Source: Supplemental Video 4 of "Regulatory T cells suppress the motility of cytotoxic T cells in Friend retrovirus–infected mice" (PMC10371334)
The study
The authors use intravital 2-photon microscopy in the tibial bone marrow of living, anaesthetised mice to follow virus-specific cytotoxic T lymphocytes (CTLs) at 8, 10 and 14 days after FV infection, and ask whether regulatory T cells affect their movement and contacts.

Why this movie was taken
It is the 14-day example of CTLs meeting targets; undepleted mice in this experiment were C57BL/6 wild type. Red: transferred FV-specific tdTomato+ CTLs. Green: CFSE-stained B cells loaded with the FV GagL peptide (targets), transferred shortly before imaging. Blue: QTracker 655-stained B cells without peptide (controls). A CTL scored as in contact (under 3 µm from a target) is surrounded in green. Track lines: cyan/blue, CTL not in contact; yellow, CTL in contact (title card and video legend; the paper's figure legend reverses these). Endogenous CTLs are unlabelled. A title card opens the file, then a single panel. Scale bar 50 µm; the clock reads 105:00 at the end, probably min:s; z-stacks about one per minute or faster; playback 5 fps.

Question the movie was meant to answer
How does a CTL move and behave around target cells at 14 days, and how long do contacts last?

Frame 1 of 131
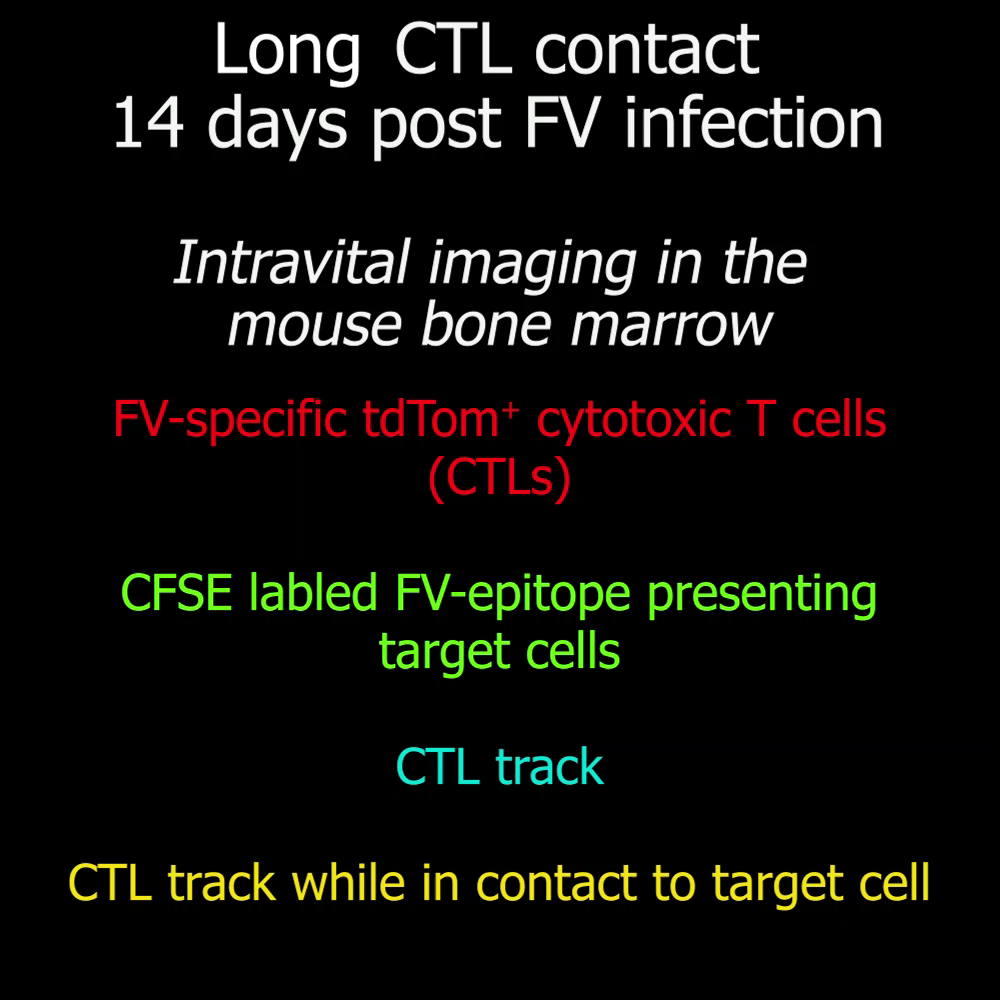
The system is the tibial bone marrow of a living mouse 14 days after Friend virus infection, where virus-specific CTLs patrol among stromal, blood-forming and infected cells. The tdTomato+ CTLs carry receptors for the viral GagL peptide. The CFSE-stained B cells present that peptide on MHC class I, while QTracker-stained B cells without it test whether CTLs linger because of antigen or merely because cells are crowded together.

From other work, a CTL crawls amoeba-like until its receptor binds its peptide. Calcium signalling and LFA-1 adhesion then slow it, a synapse forms, and perforin and granzymes can be delivered before it detaches. In this infection, regulatory T cells expand by about two weeks and restrain CTL killing, so a long contact could mean sustained engagement, slow or failed killing, or poor detachment. Duration alone cannot separate these, and the 3 µm criterion reports proximity rather than a synapse. Unlabelled endogenous CTLs may also touch the same targets.

The movie asks how a CTL's path changes near a target and how long it stays. No cells are visible yet: the title card announces a "long CTL contact", the authors' description, so the state of the CTLs and targets remains to be seen.

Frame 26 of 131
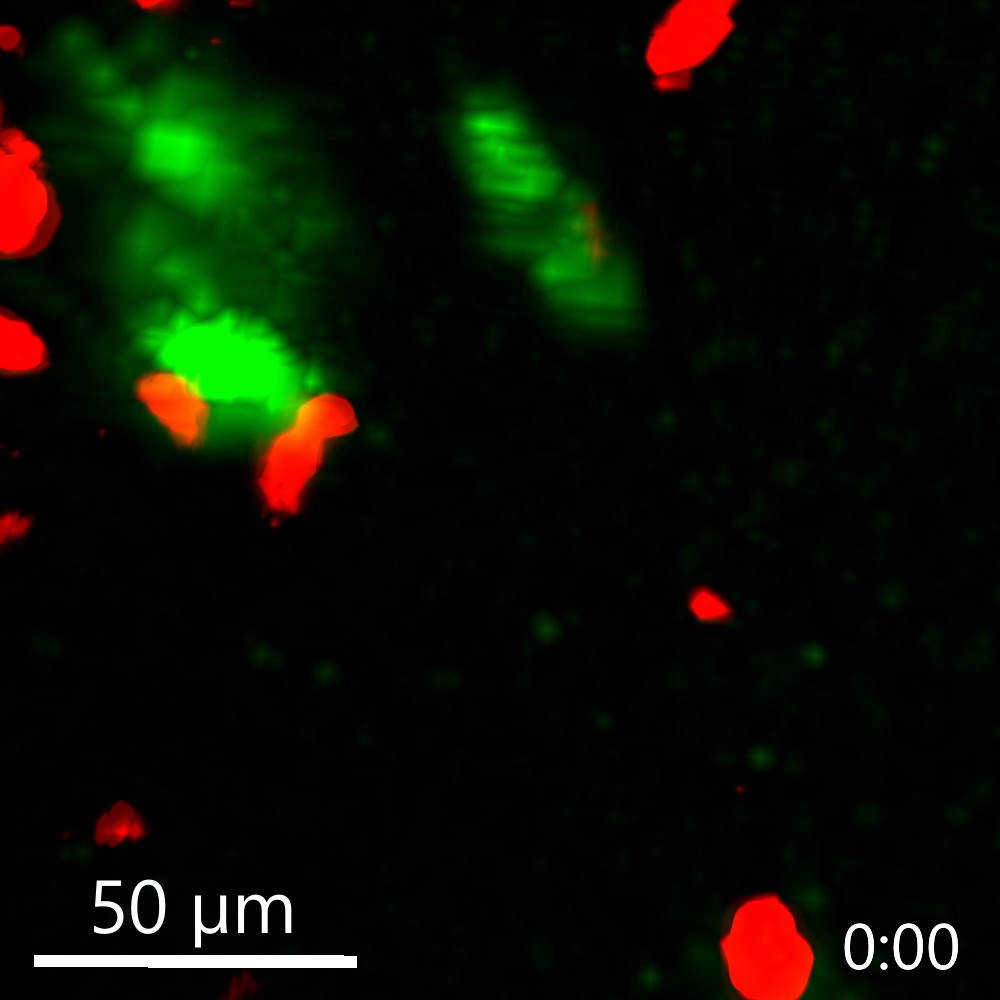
At the start of imaging, two tdTomato+ bodies, presumably CTLs, already lie against the same bright CFSE-labelled target material, so any engagement here may have begun before the clock started. One is compact, about 12 by 8 µm. The other is roughly 22 µm long and bent, with one end next to the target. That outline would fit a crawling T cell, two touching cells or a cell settled in place, and a single time point cannot choose between them. Neither is marked as a scored contact, and overlap in a projected stack does not prove that membranes touch.

The bright CFSE body spans about 20 µm, too large for one B cell, so it is probably a cluster, widened by saturation. The dimmer, diffuse and elongated CFSE areas could be deeper or moving targets, or dye taken up by phagocytes. Other CTLs sit apart from targets, and no QTracker controls are evident, so antigen specificity cannot be judged here.

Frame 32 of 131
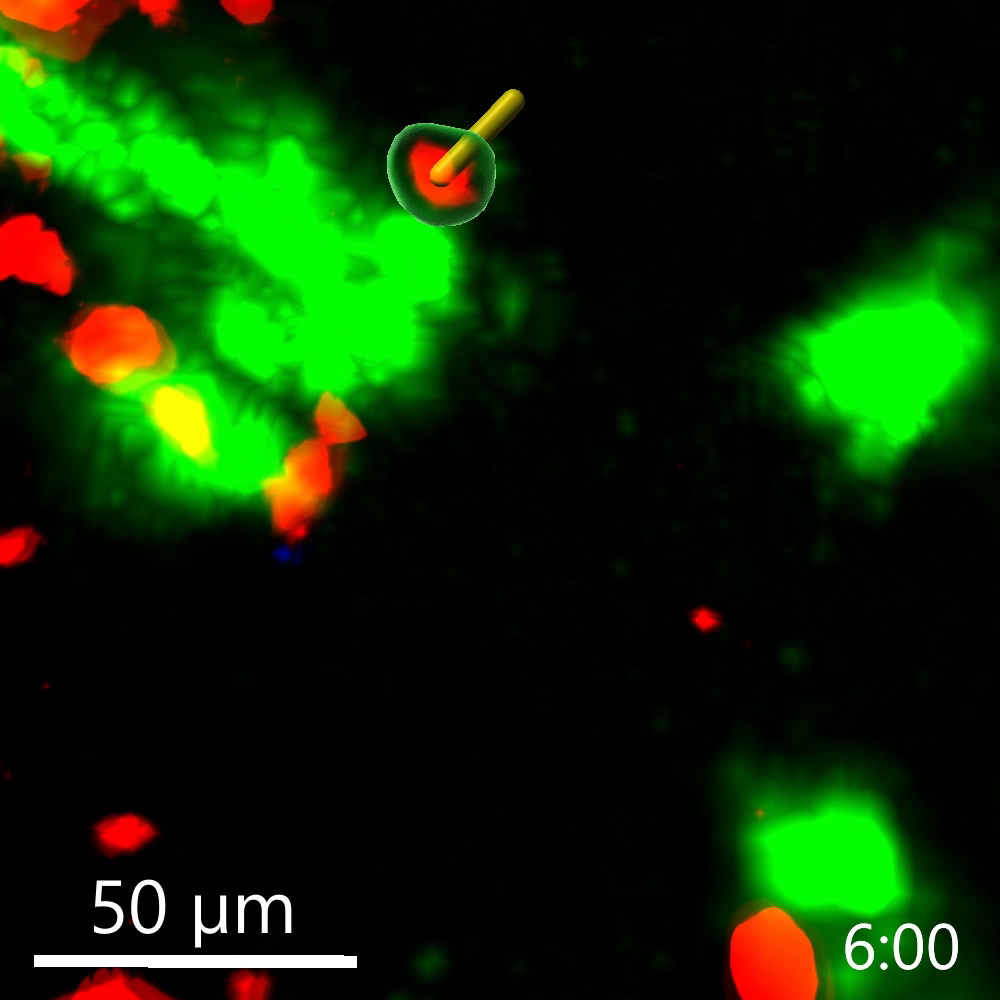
The tracked CTL has gone from migrating to its first scored contact. It crawled about 45 µm in projection over six minutes (roughly 7 µm/min, unevenly), meeting the contact criterion at 4:00 and 6:00 but not 5:00. Its last step is short, perhaps an early slowing; this could be receptor engagement or an ordinary pause, and proximity cannot show a synapse.

Targets also come to the CTLs. CFSE-labelled bodies appear within a minute, some vanish again, and bright material builds into an elongated band beside the CTLs. B cells transferred just before imaging are probably still moving through or clustering in sinusoids, though no vessel is labelled. One CTL near the edge barely moves while a target crawls past it.

The compact and bent tdTomato+ bodies beside the cluster do not migrate at all in these six minutes, although the bent one changes outline and now has two lobes. They could be CTLs arrested on targets, or another non-motile fluorescent cell. A different CTL stretches toward the compact body, then rounds up alongside it. QTracker specks touch the bent body, too small to be intact control B cells.

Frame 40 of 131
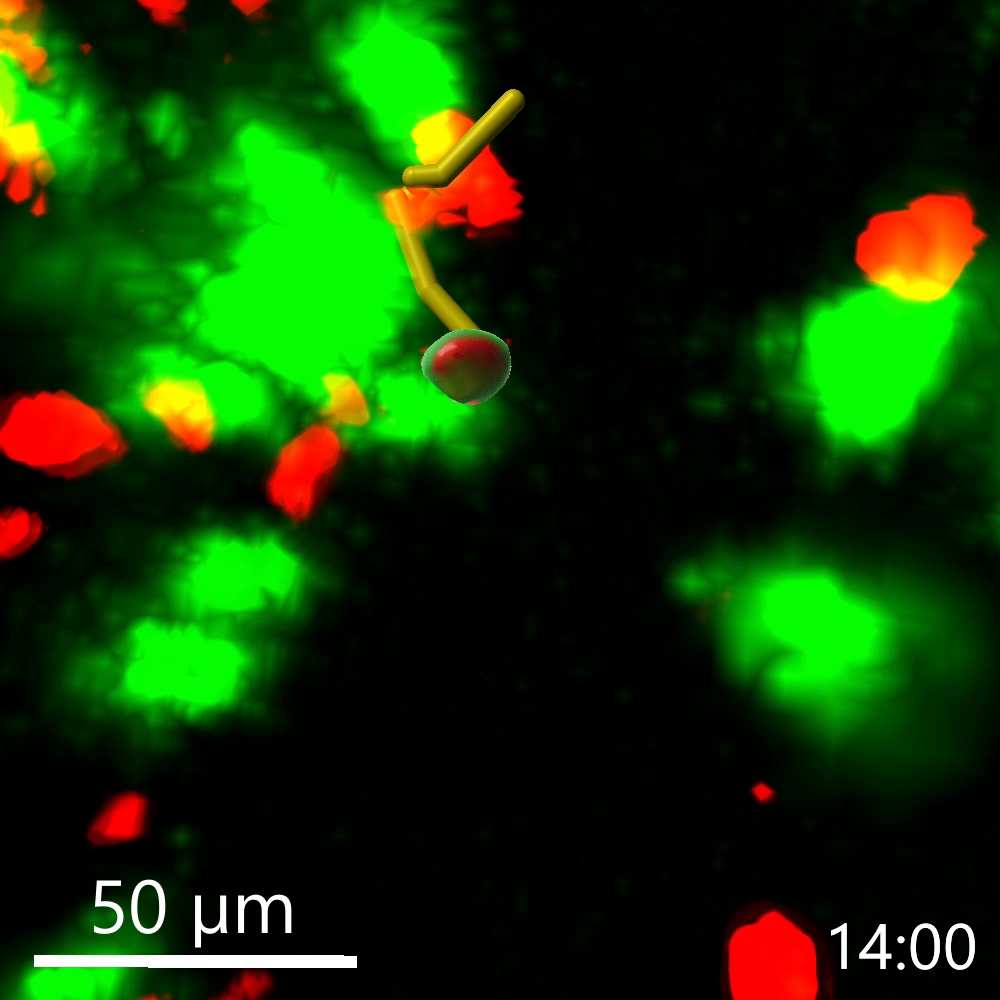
The tracked CTL holds near the target cluster, then slides along its edge and is scored in contact at every time point except 8:00. It stays within about 10 µm from 6:00 to 11:00, travels roughly 28 µm in the next two minutes, then slows again. Lasting contact here therefore need not mean being anchored to one target: the CTL may be probing several in turn, though dim adhesion and short synapses can't be separated here. A CTL-sized, target-overlapping body remains near the old site at 13:00, so a tracking swap is also possible.

Other CTLs are recruited or happen by: one joins beside the tracked cell by 9:00, and another docks on the isolated target by 13:00. Several pairs separate. The target near the edge CTL crawls tens of micrometres away while that CTL stays, which argues against a quick, lethal hit. The CTL that had rounded up beside the compact body backs off, while the compact and two-lobed bodies stay where they were. No loss of targets can be attributed to killing, and without visible controls antigen dependence remains untested.

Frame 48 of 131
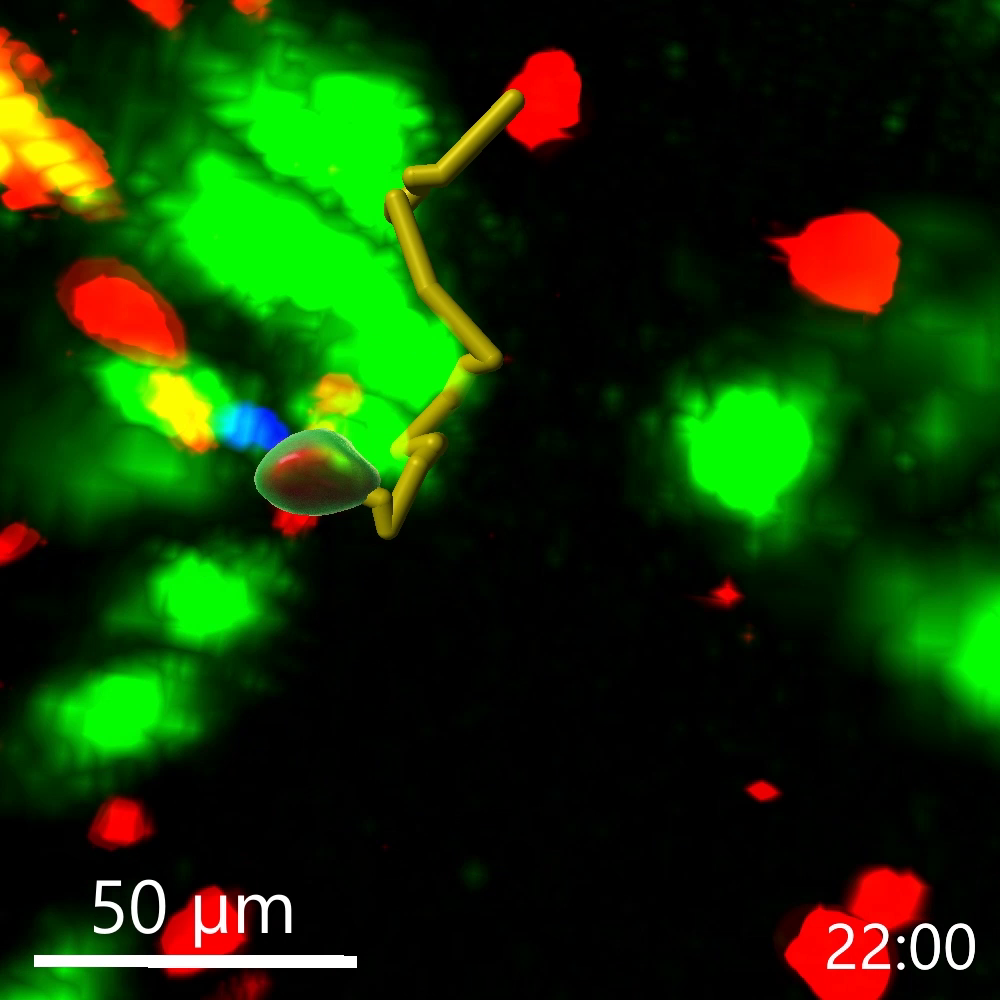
The tracked CTL scans the target cluster rather than arresting on it. It stays scored in contact at each time point but zigzags along the cluster's edge, covering about 50 µm of path for only about 28 µm net. That speed, 6–7 µm/min, matches its approach and is close to the average speed of comparable Friend-virus-specific CTLs in marrow at day 14 in other work (6.8 µm/min; PMC11089113). Scored contact has therefore not slowed it, and the contact, now about 16 minutes old, resembles serial probing through brief moving synapses (kinapses) more than one stable synapse. It now overlaps the motionless two-lobed tdTomato+ body beside the cluster, so its outline is uncertain.

Its neighbours release targets. The CTL docked on the isolated target separates by 17:00; that target probably persists, bright and mobile, with no visible lysis, though death can lag behind contact. The CTL left at the tracked cell's earlier site holds on until 18:00, then apparently crawls 50–60 µm away by 22:00, so detachment is not generally blocked.

A cell-sized QTracker body, plausibly the first intact control, appears at 19:00 and lies beside the tracked CTL by 22:00. One brief encounter cannot test antigen dependence.

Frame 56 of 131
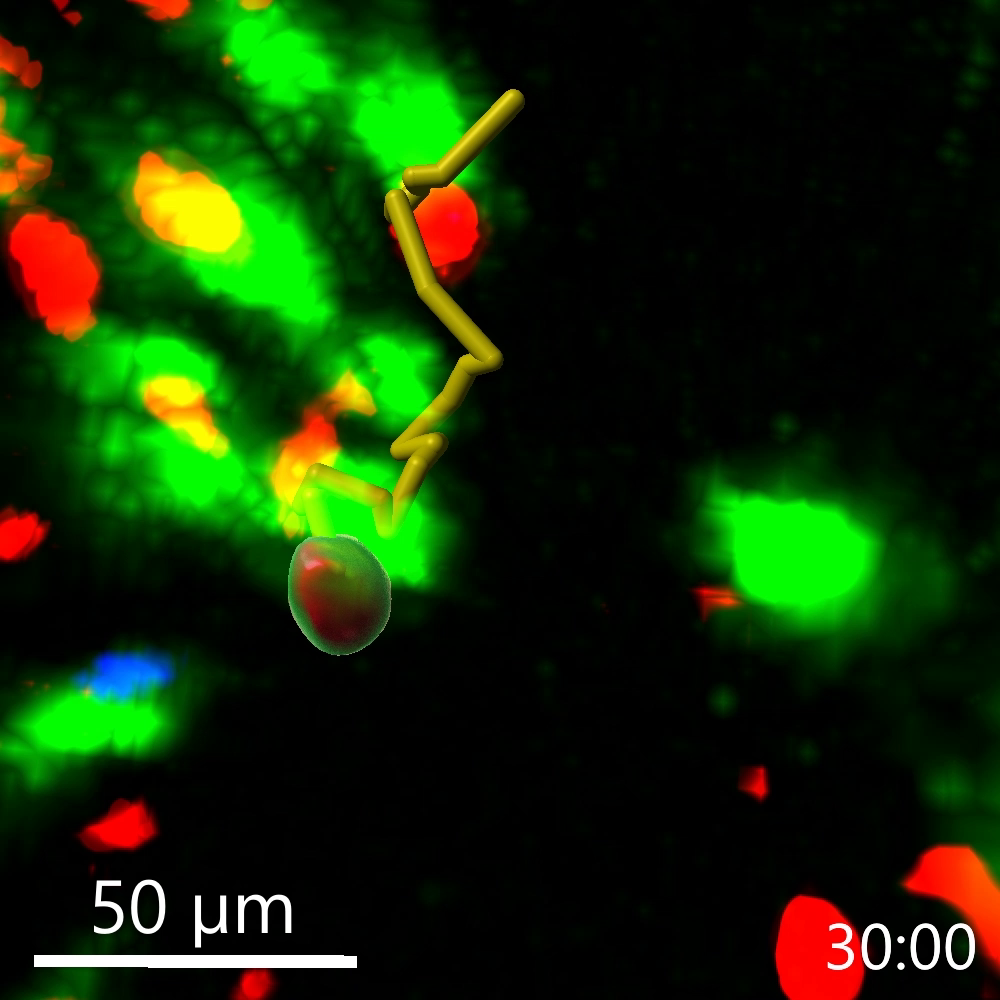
The tracked CTL now does what it had not done before: it nearly stops on the target cluster. From 22:00 to 27:00 it shifts only a few micrometres at a time within a zone about 6 µm wide, then slides roughly 19 µm in three minutes. It is still scored in contact at 30:00, about 24 minutes in. My scanning description therefore needs amending: this contact mixes arrest, as in a stable synapse, with crawling probes. CFSE-labelled material extends beside the CTL as it moves, so a target may be moving with it.

The body it overlapped is the two-lobed, waisted one present beside the cluster since 0:00. The tracked CTL moves clear of it and it stays put, so they are separate, although the outline was ambiguous while they overlapped. After thirty minutes without migrating, it and the compact body are either long-arrested CTLs or not migrating CTLs at all. Another CTL crawls in and reaches a target around 27:00.

The QTracker body leaves at about 5 µm/min while the CTL holds, consistent with antigen-dependent retention, but only one encounter. The CFSE band resolves into separate bodies, which could be dispersal or depth change rather than killing; the isolated target persists and moves.

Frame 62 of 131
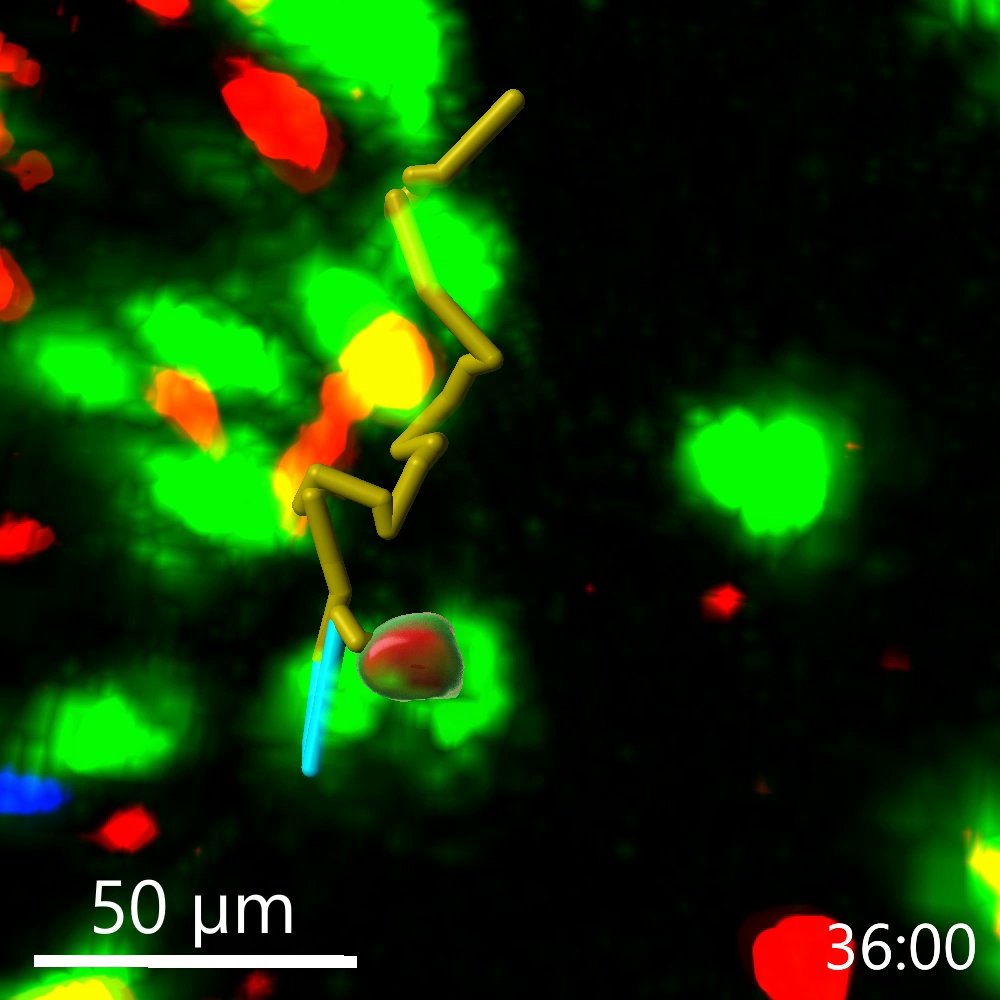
The tracked CTL lets go of its target, then turns back and re-engages, so detachment is neither blocked nor final. After about 25 minutes of scored contact it is free at 32:00 and 33:00, then reverses about 23 µm within a minute and is in contact again from 34:00. Meanwhile the CFSE-labelled target material follows it for roughly 13 µm, and by 36:00 the CTL sits between two target bodies. The reversal could reflect chemokine sensing, residual adhesion or ordinary turning, and the gap is small enough that the 3 µm rule may split one encounter in two.

Neighbours also exchange partners: one CTL parts from a target that persists, another reaches a target around 34:00–35:00, and the waisted body stays put. The QTracker body passes a small tdTomato+ speck that has not moved since 0:00, so this is not an encounter with a patrolling CTL, and drifts off. Because CTLs also leave peptide-loaded targets, its departure is weaker evidence for antigen-dependent retention than I suggested. No lysis is evident; the isolated target remains bright and mobile.

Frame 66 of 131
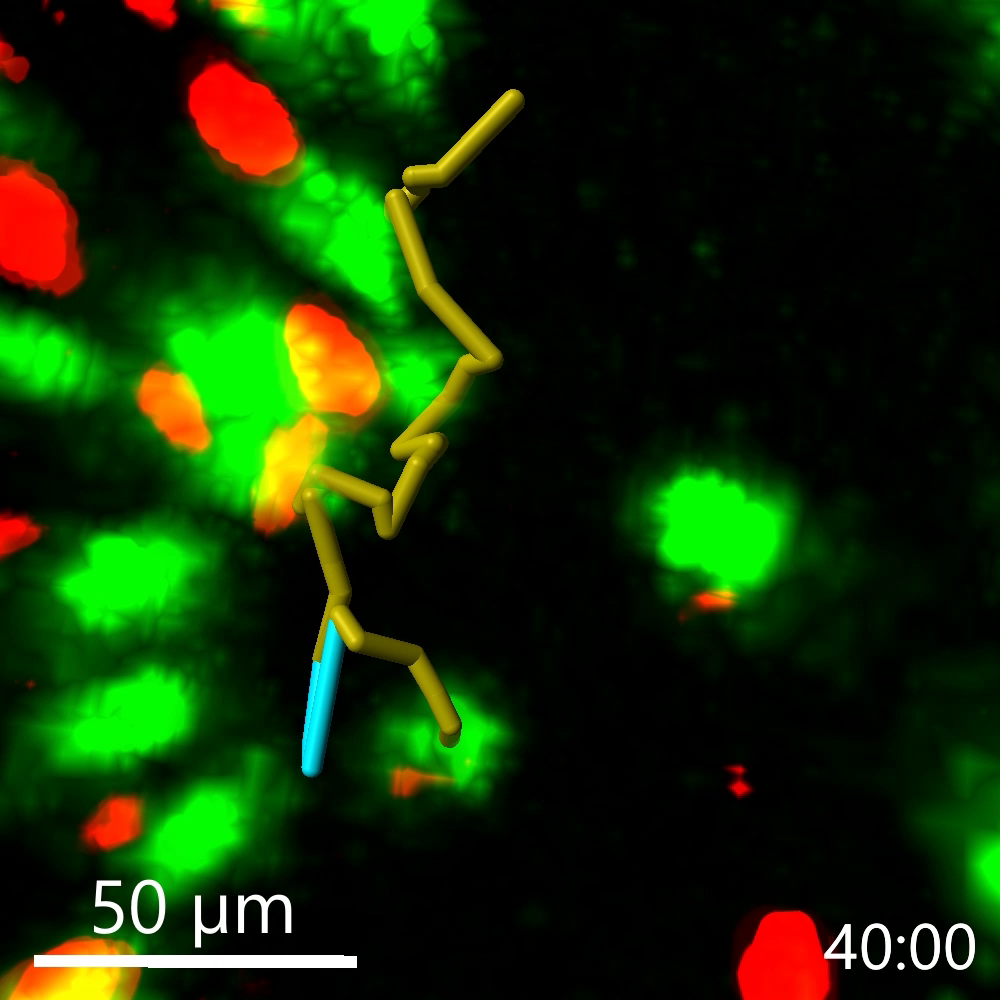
The tracked CTL keeps hold of one target but loses the other, and then drops out of view without a seen detachment. It travels about 13 µm from 36:00 to 38:00 with one CFSE-labelled target alongside, while the second separates by roughly 24 µm. This selective pairing fits a mobile contact. At 39:00 the scored cell body disappears, and by 40:00 a small tdTomato+ sliver lies beside a dimmer, patchier target. Both signals fading together makes drift out of the imaged depth the likeliest reason; CTL fragmentation or target damage is possible but unproven. Scored contact so far spans about 32 minutes with two brief gaps (8:00 and 32:00–33:00), and the absence of a marker at 39:00–40:00 does not by itself mean that the cells have parted.

Within the cluster, CTLs largely stay while a target slips away about 19 µm, and another CTL comes to lie against the waisted body, which still has not moved. Away from targets, another CTL crosses at roughly 14–23 µm/min, which suggests proximity to targets slows CTLs, though a vessel could also have carried it and it is clipped by the field edge.

